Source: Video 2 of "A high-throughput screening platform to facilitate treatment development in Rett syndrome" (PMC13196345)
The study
The authors differentiate astrocytes from human pluripotent stem cells carrying MECP2 mutations that cause Rett syndrome, and from matched wild-type controls. They screen drugs and siRNAs using a mitochondrial membrane potential assay, then follow up selected hits with other assays, including calcium imaging.

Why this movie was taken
It is one of two example recordings (Videos 1 and 2) of live cultured astrocytes, one mutant and one wild-type control, without siRNA. The file has no caption, so which of the two this is, and the exact line (probably R294X or its corrected control), is unsure. Cells are loaded with Fluo-4, a dye that brightens when cytosolic calcium rises. No stimulus is described. It is a single panel in false colour, apparently from dark blue (low) through green and yellow to red (high); no colour key is given. The printed clock runs from 00:00 to 04:25, about 1 s per frame, although the methods state one frame every 2 s. Scale bar 100 µm.

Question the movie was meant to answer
Does cytosolic calcium in these astrocytes change over time without stimulation, and if so in which cells, how often and how strongly?

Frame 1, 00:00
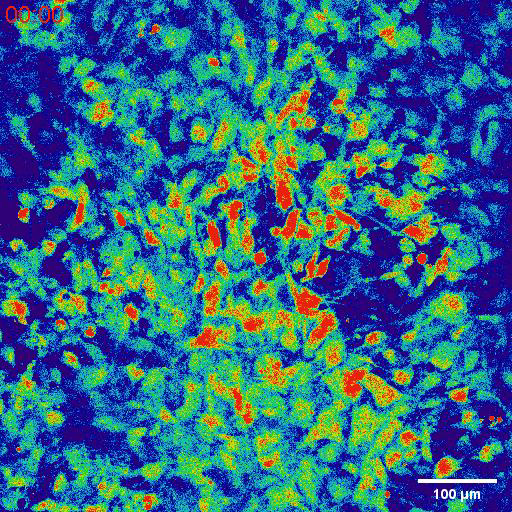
This is a dense culture of stem-cell-derived astrocytes, either Rett mutant or matched control. Astrocytes barely fire electrically; much of their signalling runs through cytosolic calcium. From other work, receptors for ATP or glutamate drive IP3 production, IP3 opens release channels on the endoplasmic reticulum, and calcium also enters across the plasma membrane. SERCA and plasma-membrane pumps then clear it over seconds to tens of seconds. Gap junctions and released ATP can carry the signal to neighbours. With no stimulus described, the recording asks whether this machinery runs spontaneously, and whether cells act alone or together.

At the start, the astrocytes form an uneven, nearly continuous sheet with cell-poor gaps crossed by thin processes. Most somata give low to intermediate Fluo-4 signal, while scattered elongated, angular or compact cells, many in the central, crowded part, sit at the top of the scale, beside much dimmer neighbours. Calcium may therefore be high in a subset, but Fluo-4 is not ratiometric, so thicker somata or heavier dye loading would look the same, and the small, rounded bright cells could be stressed or dying. Only change over time can separate active cells from those that are steadily bright.

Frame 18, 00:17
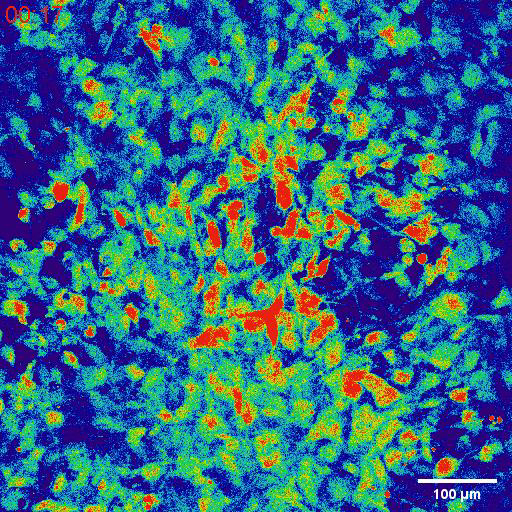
Single astrocytes are now raising their cytosolic calcium without any described stimulus, and they do so one at a time. A cell near the upper left edge of the culture climbs to the top of the scale within about 3 s and is still high at 00:17. The right-hand lobe of a triangular cell in the crowded lower centre follows by about 00:08, then a compact cell beside the left-hand gap by about 00:14. Last, a star-shaped astrocyte in the centre ignites: a patch in its soma appears at 00:15, its thick processes are full one frame later, and its thin ends light up by about 00:17.

So fast a rise, starting in the soma and filling the cell, fits IP3 receptors opening cooperatively, each amplifying release from the next, though calcium entry could start or add to it. The onsets are scattered, with no spreading front between them, which argues against a wave so far. Signal at the top of the scale hides true amplitudes. Most initially bright cells barely change, so their brightness probably reflects dye load, thickness or sustained calcium.

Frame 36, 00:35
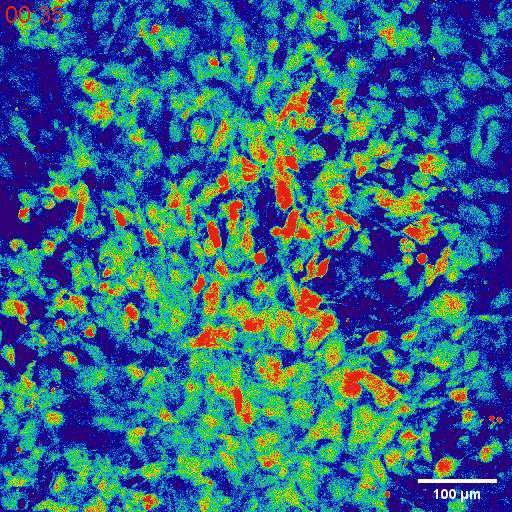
The astrocytes that fired earlier are now clearing their calcium. The star-shaped cell holds its peak to about 00:20, when signal also reaches down a thin process toward the cell below. Its processes dim from about 00:23 to 00:26, the cell body follows, and by 00:32 it blends with its surroundings, roughly 15 s after onset. A compact bright cell beside it remains, so part of what looked like its soma was probably this overlapping neighbour. The cells at the upper left and beside the left-hand gap also decline, more slowly.

Recovery shows these rises are reversible signals rather than dye load or dying cells. SERCA and plasma-membrane pumps probably drive it once release channels close; thin processes, with more membrane per volume, may empty sooner, or simply started less elevated.

The cell below does not follow with a clear transient. To the star cell's right, a bright neighbour and its tapering process strengthen from about 00:26, and a small cell to its left rises near 00:32. Spread is possible, but so are independent onsets.

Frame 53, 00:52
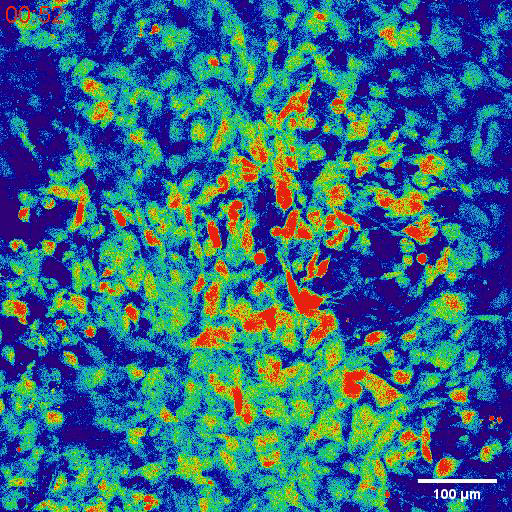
Astrocytes keep firing while earlier ones recover, and two pairs now hint at communication. Near the scale bar, a round cell peaks at about 00:45 while the elongated cell next to it, some 35 µm away, climbs between about 00:40 and 00:50. The round cell clears within seconds and the elongated one stays high. The bright astrocyte bordering the central gap then fills its long tapering process between about 00:46 and 00:49. Its soma was already at the top of the scale, so whether calcium rose there first is hidden. Around 00:52 a branched cell about 50 µm to its lower left flares beside a compact, steadily bright one.

In other astrocyte cultures, evoked waves travel at roughly 9–23 µm/s (PMC5640625), so lags of a few seconds fit gap-junctional IP3 or released ATP. Yet no clear front crosses the cells between, and chance timing remains possible. The branched cell may be the earlier star-shaped one firing again, which would imply its stores refilled within about half a minute, but overlap blurs its identity.

The cell beside the left-hand gap has now largely recovered, an event lasting tens of seconds.

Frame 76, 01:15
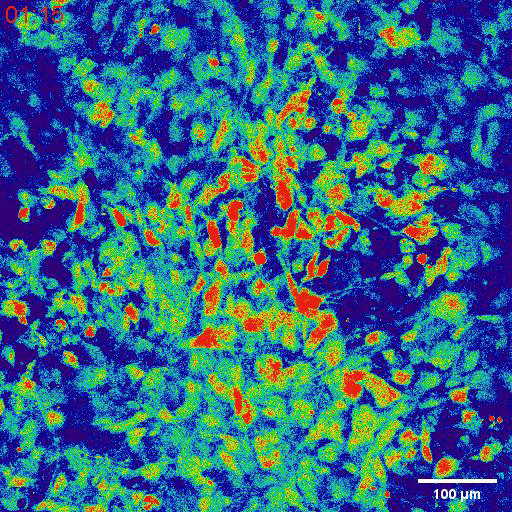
The star-shaped astrocyte has fired a second time, so at least one cell here oscillates rather than discharging once. By 00:56 the branched cell regains the earlier outline, including the thin process reaching the cell below, which settles the identity left open before. Its onsets are about 36 s apart, and again the processes fade first, from about 01:04, with the soma blending in by about 01:11. Such a repeat fits IP3-receptor release, clearance and store refilling, though pulsed calcium entry is possible. If frames were really 2 s apart, these times double.

The triangular neighbour to its left brightens near 00:56, as it did near 00:25 and 00:44, dims by about 01:05 and is brightening again by 01:15. It therefore appears to oscillate too, on a shorter and different rhythm, so one coincidence with the star is weak evidence for coupling. An elongated cell beside the lower-left gap peaks in its soma near 00:56, then along its tail by about 01:00, and gives a smaller second pulse near 01:14. It lies over 200 µm away with no front between, so it probably fired independently. The gap-bordering astrocyte's process clears slowly, still partly elevated at 01:15, so recovery rates differ between cells.

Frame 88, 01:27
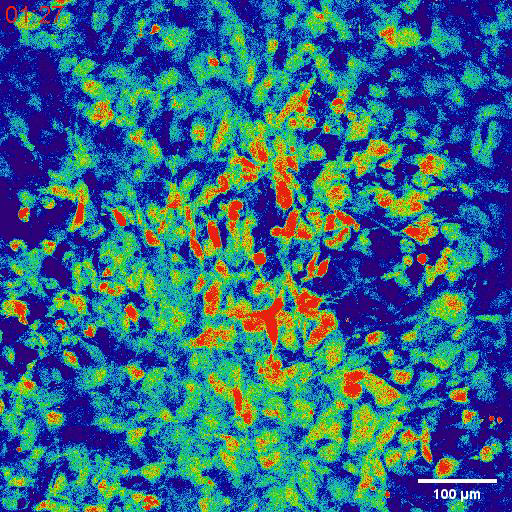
The star-shaped astrocyte fires a third time, making it look like a fairly regular oscillator. It is quiet until 01:23, fills through soma and thick processes by 01:25, and by 01:27 signal extends into the thin process reaching the cell below. Its onsets are now 36 and 33 s apart, which fits a cycle of IP3-receptor release, inactivation and store refilling, though rhythmic calcium entry is not excluded. The cell below again shows no clear transient, so contact alone does not pass the signal on.

The triangular neighbour peaks near 01:17 and clears from about 01:19, before the star cell fires, then stays low during the star's spike. Its last four rises are only about 12–21 s apart, so it runs on its own faster rhythm. That mismatch weakens the case for tight coupling.

The gap-bordering astrocyte's process empties and its soma then starts to leave saturation, so part of that soma's brightness was elevated calcium. A slender cell over 100 µm to the star cell's upper left also rises, probably independently.

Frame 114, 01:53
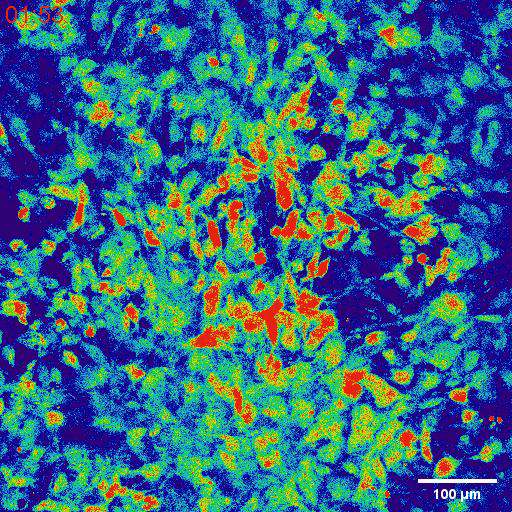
The star-shaped astrocyte fires a fourth time, but early, so my "fairly regular oscillator" was too strong. Its third event fades from about 01:36, but a trace remains in soma and lower process at 01:44 to 01:47 when the fourth begins. Soma and thick processes are full again by 01:49, about 23 s after the previous onset rather than 33–36 s. Release therefore restarts before the cytosol is fully cleared, and that leftover calcium could itself sensitise IP3 receptors. In other cultured astrocytes, spontaneous spikes follow a recovery time estimated at about 20 s plus a random wait (PMC2917103), so 23 s may be close to the minimum.

The triangular neighbour peaks near 01:52, this time alongside the star cell. Given its earlier mismatch, occasional weak coupling or coincidence both remain possible.

Far away, a branched astrocyte near the lower left edge flares by 01:36 and declines, keeping a partial signal. A cell at the left edge fires abruptly near 01:42, and a small compact cell about 140 µm left of the star peaks near 01:35, as it had near 01:02. The round cell near the scale bar fires again near 01:52, without its elongated partner. No front links these events.

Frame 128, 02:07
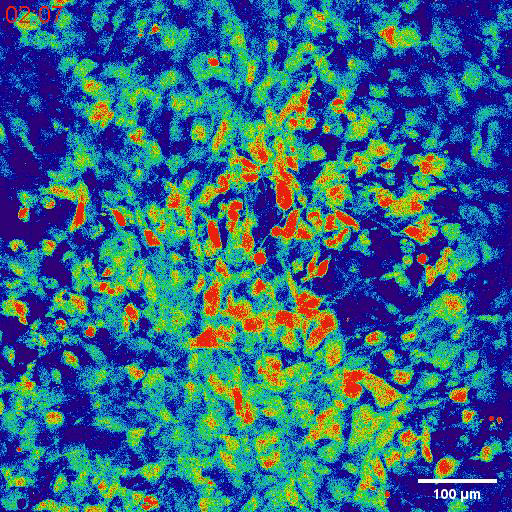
The star-shaped astrocyte clears its fourth calcium spike. Its soma and processes stay full to about 01:55, then retreat from about 01:58 and blend in by about 02:05. That is again a roughly 15 s event, so duration seems steadier than interval. This would fit release ending and pumps clearing at a similar rate each time, while the next onset depends on a more random trigger.

The compact astrocyte touching its right side climbs while the star is still full, from about 01:50, reaches the top of the scale by about 02:00 and is still there at 02:07. It begins within a few seconds of the star's fourth onset, so gap-junctional IP3 or ATP could explain it. It did not respond to the first three spikes, though, so coincidence cannot be excluded. The triangular neighbour partly subsides around 01:58, then is strong again at 02:07 while the star cell is quiet, further weakening the case for tight coupling there.

Elsewhere, the branched astrocyte at the lower left loses its remaining partial signal, and the round cell near the scale bar comes down from its second transient. About 100 µm to its left another cell rises from about 02:03 and peaks near 02:07.

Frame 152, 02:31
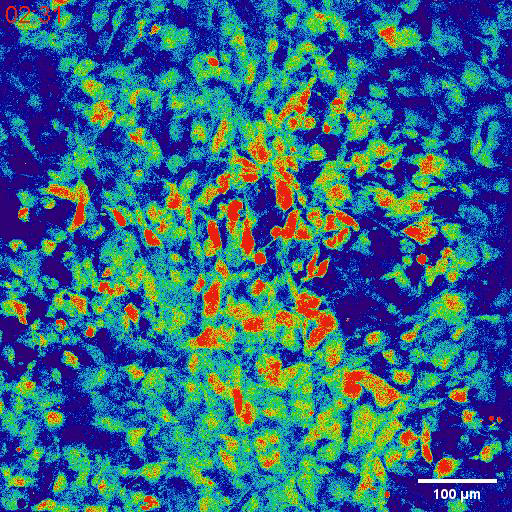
The star-shaped astrocyte goes through its longest pause so far: no clear fifth spike appears by 02:31, over 40 s after its fourth onset. A roughly 15 s event would be hard to miss. This strengthens the case for irregular, chance-triggered release and argues against steadily rising IP3 speeding the cycle. Slow store refilling or a fall in IP3 could also lengthen the wait.

Its compact right-hand neighbour stays high for much of the interval and is partly dimmer by 02:31, without the star cell refiring. The triangular neighbour keeps its own rhythm through the pause, dimming to about 02:18 and rising again near 02:25, so it does not need the star's spikes to fire.

Other astrocytes take over. An elongated cell left of the central gap fills to about 02:19 and remains at the top of the scale, a slower, more sustained rise that may involve calcium entry alongside release. A small cell below it brightens to about 02:19. A small cell over 100 µm below the star gives a brief isolated transient near 02:27, at half its height for about 10 s. No front links them, and a cell beside the left-hand gap also strengthens, so firing remains local and largely unsynchronised.

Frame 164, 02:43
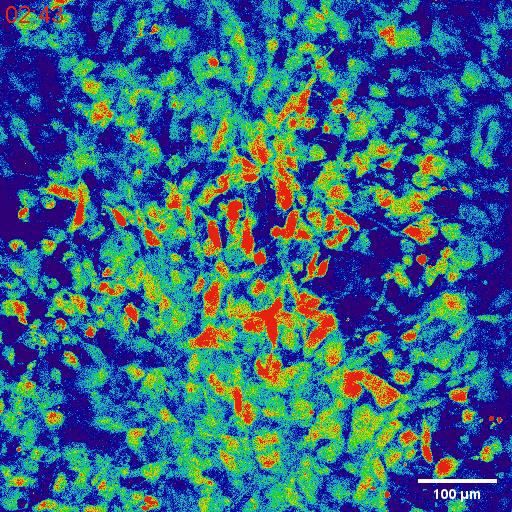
The star-shaped astrocyte fires its fifth calcium spike, so the long pause was a wait rather than the end of its activity. The cell is quiet at 02:37, and by 02:39 its soma and thick processes are full. That is about 50 s after the previous onset, compared with 23–36 s before. A similar all-at-once rise after such different waits fits a threshold event, probably chance opening of enough IP3 receptors to ignite cell-wide release.

The soma leads and the thin ends of the upper and lower processes, some 60 µm apart from it at most, follow within about 1–2 s. Regenerative release or diffusion along the process could carry it, though thin processes also hold little dye and may only appear late.

The cell below strengthens modestly from about 02:33, before the star cell visibly fires, so the star's spike cannot have started it. Later signal at its top may partly be the overlapping process tip. The compact right-hand neighbour fades further, so it does not join this spike, weakening the earlier hint of communication. The small compact cell about 140 µm to the left fires near 02:40, within a few seconds of the star, but no front crosses the space between and their earlier events did not coincide.

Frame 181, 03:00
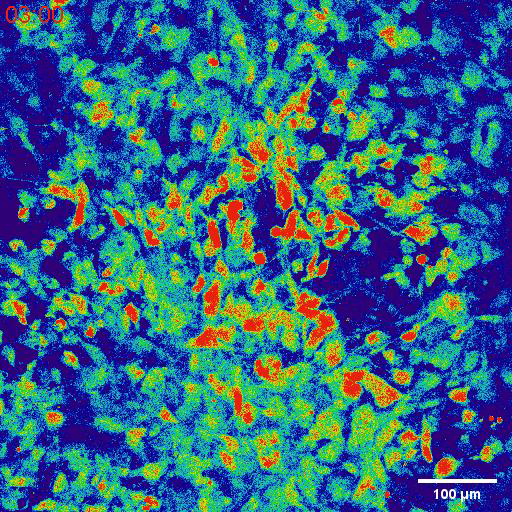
The star-shaped astrocyte clears its fifth calcium spike in much the same time as before, even after the longest wait. It is still full at 02:46, its processes thin out from about 02:49, and it blends into its surroundings by about 02:57, some 17–19 s after onset. A longer wait therefore did not produce a clearly longer event, which fits release shutting itself off, probably by IP3-receptor inactivation, while pumps clear the cytosol. Peak size remains hidden by saturation.

Below the right-hand gap, a slender astrocyte over 130 µm from the star fires next: between 02:43 and 02:44 its body and a long fine process fill together, reaching toward a compact cell that was already strengthening, and the signal halves by about 02:56.

The cell below the star stays high after the star's process has vanished, so its signal is mostly its own calcium. The triangular neighbour rises to a peak near 02:50, while the star is declining, so they are again out of step.

The elongated cell left of the central gap dims gradually, probably ending its sustained rise. A small cell above and left of the star strengthens modestly from about 02:52. Their different timing again shows local control, with no travelling front.

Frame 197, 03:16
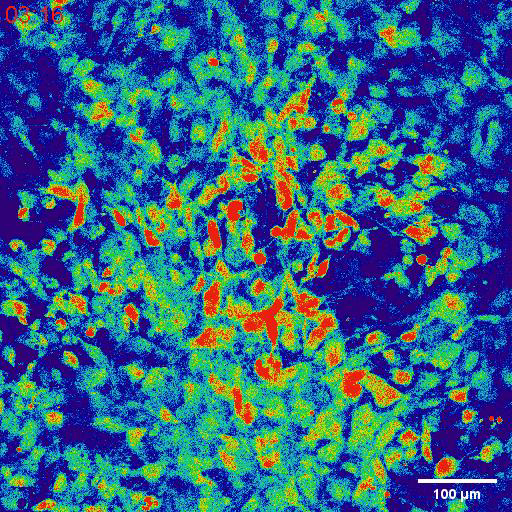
The star-shaped astrocyte fires its sixth calcium spike, so its machinery recovers fully enough to repeat after every wait. It is quiet at 03:11, soma and thick processes are full by 03:13, and by 03:16 signal reaches into the upper fine process and down the lower one to the cell below. That is about 34 s after the previous onset, close to the first two intervals, with roughly 20–26 s and 50 s between. The cell therefore keeps an average pace of about 35 s with real scatter and no steady drift, as expected if refilling and receptor recovery set a minimum wait and a chance IP3-receptor trigger adds the rest.

Its neighbours again do not follow. The cell below was already high and shows no clear added transient, the triangular neighbour fades slightly, and an elongated cell to the right dims. Left of the central gap, the elongated cell loses its lower signal, continuing its slow clearance.

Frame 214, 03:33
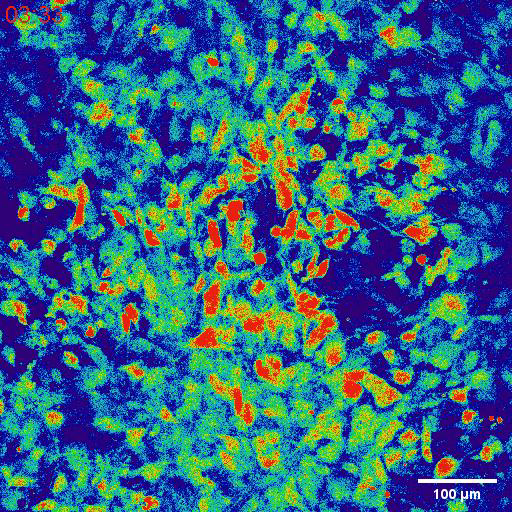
The star-shaped astrocyte shuts off its sixth calcium spike on its usual schedule. Soma and thick processes are still full at 03:19, thin out from about 03:22, and only a shrinking patch of soma is left by 03:27. By 03:30 it has blended in, about 17 s after onset. Six events of similar length after waits of very different length suggest that the end of a spike is set within the cell, probably by IP3-receptor inactivation and pumping, while the start is left to chance.

As it declines, the triangular neighbour recovers its signal, from about 03:24, again out of step. An astrocyte nearly 200 µm to the left flares within 2–3 s, between 03:22 and 03:24, beside a bright companion, and is still high at 03:33. The abrupt rise resembles the star's, but its slower recovery implies weaker clearance or continued release or entry. No front reaches it, so it probably fired independently.

Beside the left-hand gap, one elongated arm dims while the adjoining one stays high; these may be two cells.

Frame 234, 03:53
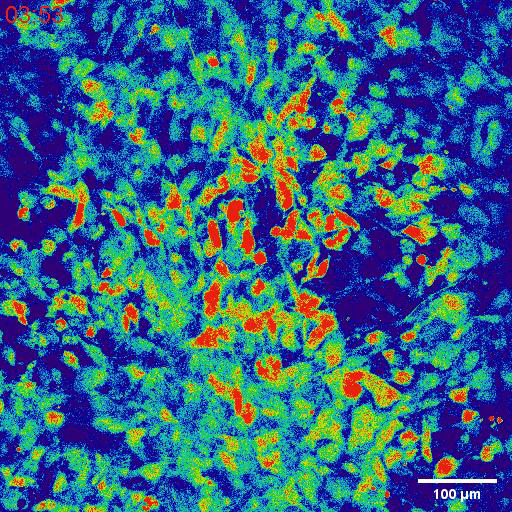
The star-shaped astrocyte fires a seventh calcium spike, and this one comes early. The cell is quiet at 03:36 and has soma and thick processes full by 03:40, about 26 s after its sixth onset. It stays full to about 03:46, then its processes narrow, and by 03:53 only part of the cell remains high. A short wait therefore ends in much the usual way, again pointing to self-limiting release after a variable trigger.

About 100 µm above it, an elongated astrocyte beside the central gap climbs from about 03:36 to 03:48 and stays high. It is probably the cell with the slow, sustained rise after 02:07, now repeating it, so longer-lasting events, perhaps supported by calcium entry, may also recur. Near the top edge another elongated cell brightens gradually to a peak near 03:48.

Over 200 µm to the star's lower left, the elongated cell that fired near 00:56 fires again near 03:38, so it too repeats. Both of its main events fall within a few seconds of a star spike, but it is silent at the other five, and no front connects them, so coincidence is likely.

The right side of the triangular neighbour strengthens from about 03:43, as the star declines. Delayed signalling is possible, but earlier mismatches favour independent activity. The distant left-hand cell that flared near 03:22 is partly cleared beside its persistent companion.

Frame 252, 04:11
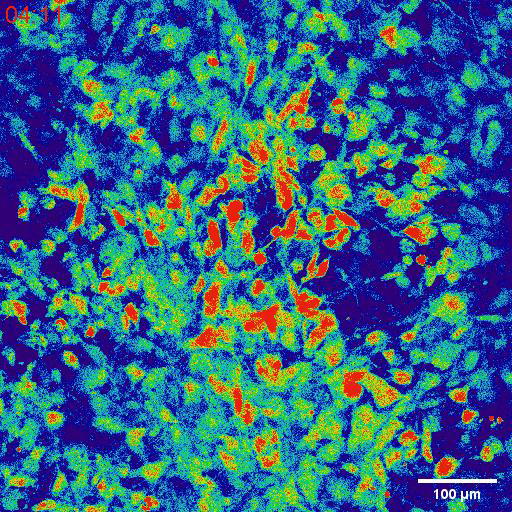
The star-shaped astrocyte ends its seventh calcium spike and fires an eighth. Its remaining signal shrinks through 03:56, is only a trace at 03:59 and is gone by 04:02. At half its height the seventh event lasts about 14–16 s, like the earlier ones, so spike duration stays steady even though the waits vary about twofold. The cell is still quiet at 04:08, then has soma and thick processes full by 04:11, about 33 s after the last onset. Over eight spikes, its average interval is about 34 s with no steady drift, so stores evidently keep refilling, probably through SERCA and calcium entry.

The triangular neighbour's left part peaks near 04:05 and its right side weakens before the star refires, so they remain out of step. The elongated astrocyte beside the central gap, probably the one with slow events, partly dims. Well above the centre, another elongated cell that began rising near 03:47 stays elevated, a sustained increase rather than a spike. A small cell to the star's upper left strengthens by 04:11, but no front links the two.

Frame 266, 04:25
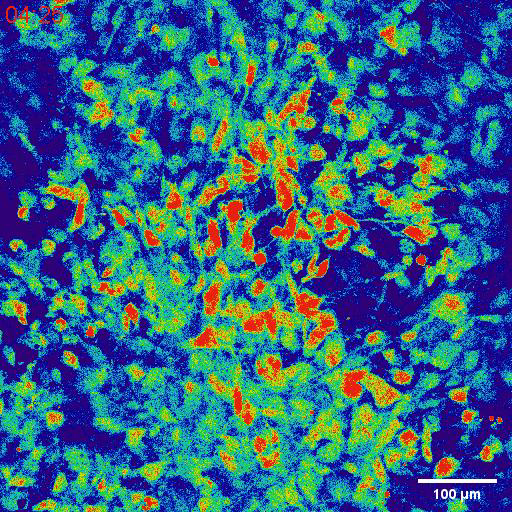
The star-shaped astrocyte is shutting down its eighth calcium spike as the recording ends. Signal fills its lower process by 04:13, and the cell stays full to about 04:20. Its arms then narrow, leaving only part of the cell high at 04:25, roughly 15 s after onset, so release and clearance still work as in earlier spikes. The triangular neighbour dims to a low near 04:20, while the star is full, again not tracking it.

At the upper edge of the right-hand gap, a small elongated cell fires abruptly between 04:17 and 04:19 and stays high. At about the same time a long, curved fine process across the upper central gap lights up, roughly 150 µm away. These probably mark local activity, since no front joins them or reaches them from the star.

Calcium therefore does change without a described stimulus, mostly in scattered single cells. The star's spikes are the clearest, about every 34 s by the printed clock, but it is not the only repeater: the triangular cell rises about a dozen times on its own rhythm, and a compact cell to the left at least six times. Most bright cells barely change. Saturation hides true spike strength, and one recording cannot reveal genotype.

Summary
Astrocytes signal largely through cytosolic calcium. From other work, IP3 receptors release it from the endoplasmic reticulum, while SERCA and plasma-membrane pumps clear it. Here, single astrocytes raise calcium without a described stimulus, at scattered times and places. The clearest, a star-shaped central cell, fires eight times, with onsets near 00:16, 00:52, 01:25, 01:48, 02:38, 03:12, 03:38 and 04:11. Each rise starts in the soma, fills the thick processes within about a second and the thin ends within 1–2 s, and lasts about 13–19 s at half its height. Intervals range from 23 to 50 s, averaging about 34 s. This pattern fits a variable trigger followed by self-limiting release, though pulsed calcium entry is possible. Other cells repeat too: a triangular neighbour brightens about a dozen times, often 12–25 s apart, and a compact cell about 140 µm away at least six times. Still others fire once or rise slowly, as in an elongated cell left of the central gap that stays high from about 02:19 to 02:46. No wave front crosses the culture, so control appears mostly local.

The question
Yes, cytosolic calcium changes without a described stimulus, but the movie answers the question only partly. By one amplitude criterion, about 55 places in the culture show at least one clear transient and about a dozen show two or more, while most cells barely change. Places are not exactly cells, so a true active fraction needs every cell outlined. The star fires about 1.8 times per minute; most active cells fire once in the 4.4 minutes. Strength is poorly resolved because peaks saturate and Fluo-4 is not ratiometric. If frames were really 2 s apart, all durations and intervals double. In earlier work, R294X human astrocytes spiked more often than controls (0.74 against 0.41 per minute in active cells, PMC5902163). The paper's companion recording, a visibly sparser culture, shows about 15 active places by the same criterion, but two recordings that differ in density and whose genotypes are uncertain cannot show a Rett effect.

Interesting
First, the star-shaped astrocyte's waits vary about twofold while its spike durations stay nearly constant, suggesting separate control of starting and stopping. Its shortest wait, 23 s, and its scatter fit the recovery time of about 20 s plus a random wait described for spontaneous spikes in other cultured astrocytes (PMC2917103). Confidence is moderate, with only eight events in one cell. Longer, faster recordings could test the interval statistics; blocking IP3 receptors, SERCA or calcium entry separately could identify the sources.

Second, touching cells run on different clocks. The triangular cell rises between the star's spikes as often as with them, the compact right-hand neighbour rises during the fourth spike but not the others, and the cell below rises before the fifth. Across the culture, events in neighbouring cells do not fall together more often than chance. Coupling may be weak, or these neighbours less excitable. I am fairly confident of the mismatch, not its cause, and rare handoffs remain possible, as in the pair near the scale bar around 00:45. Dye transfer, gap-junction or purinergic blockers, and IP3 uncaging in one cell could distinguish these.

Third, some astrocytes show sustained rather than spiking calcium, as in the elongated cell at 02:31, probably repeated after 03:36. This could reflect continued entry, slow clearance or a different maturation state. Confidence is low to moderate because overlap blurs identity. Removing external calcium, ratiometric imaging and later marker staining would help.

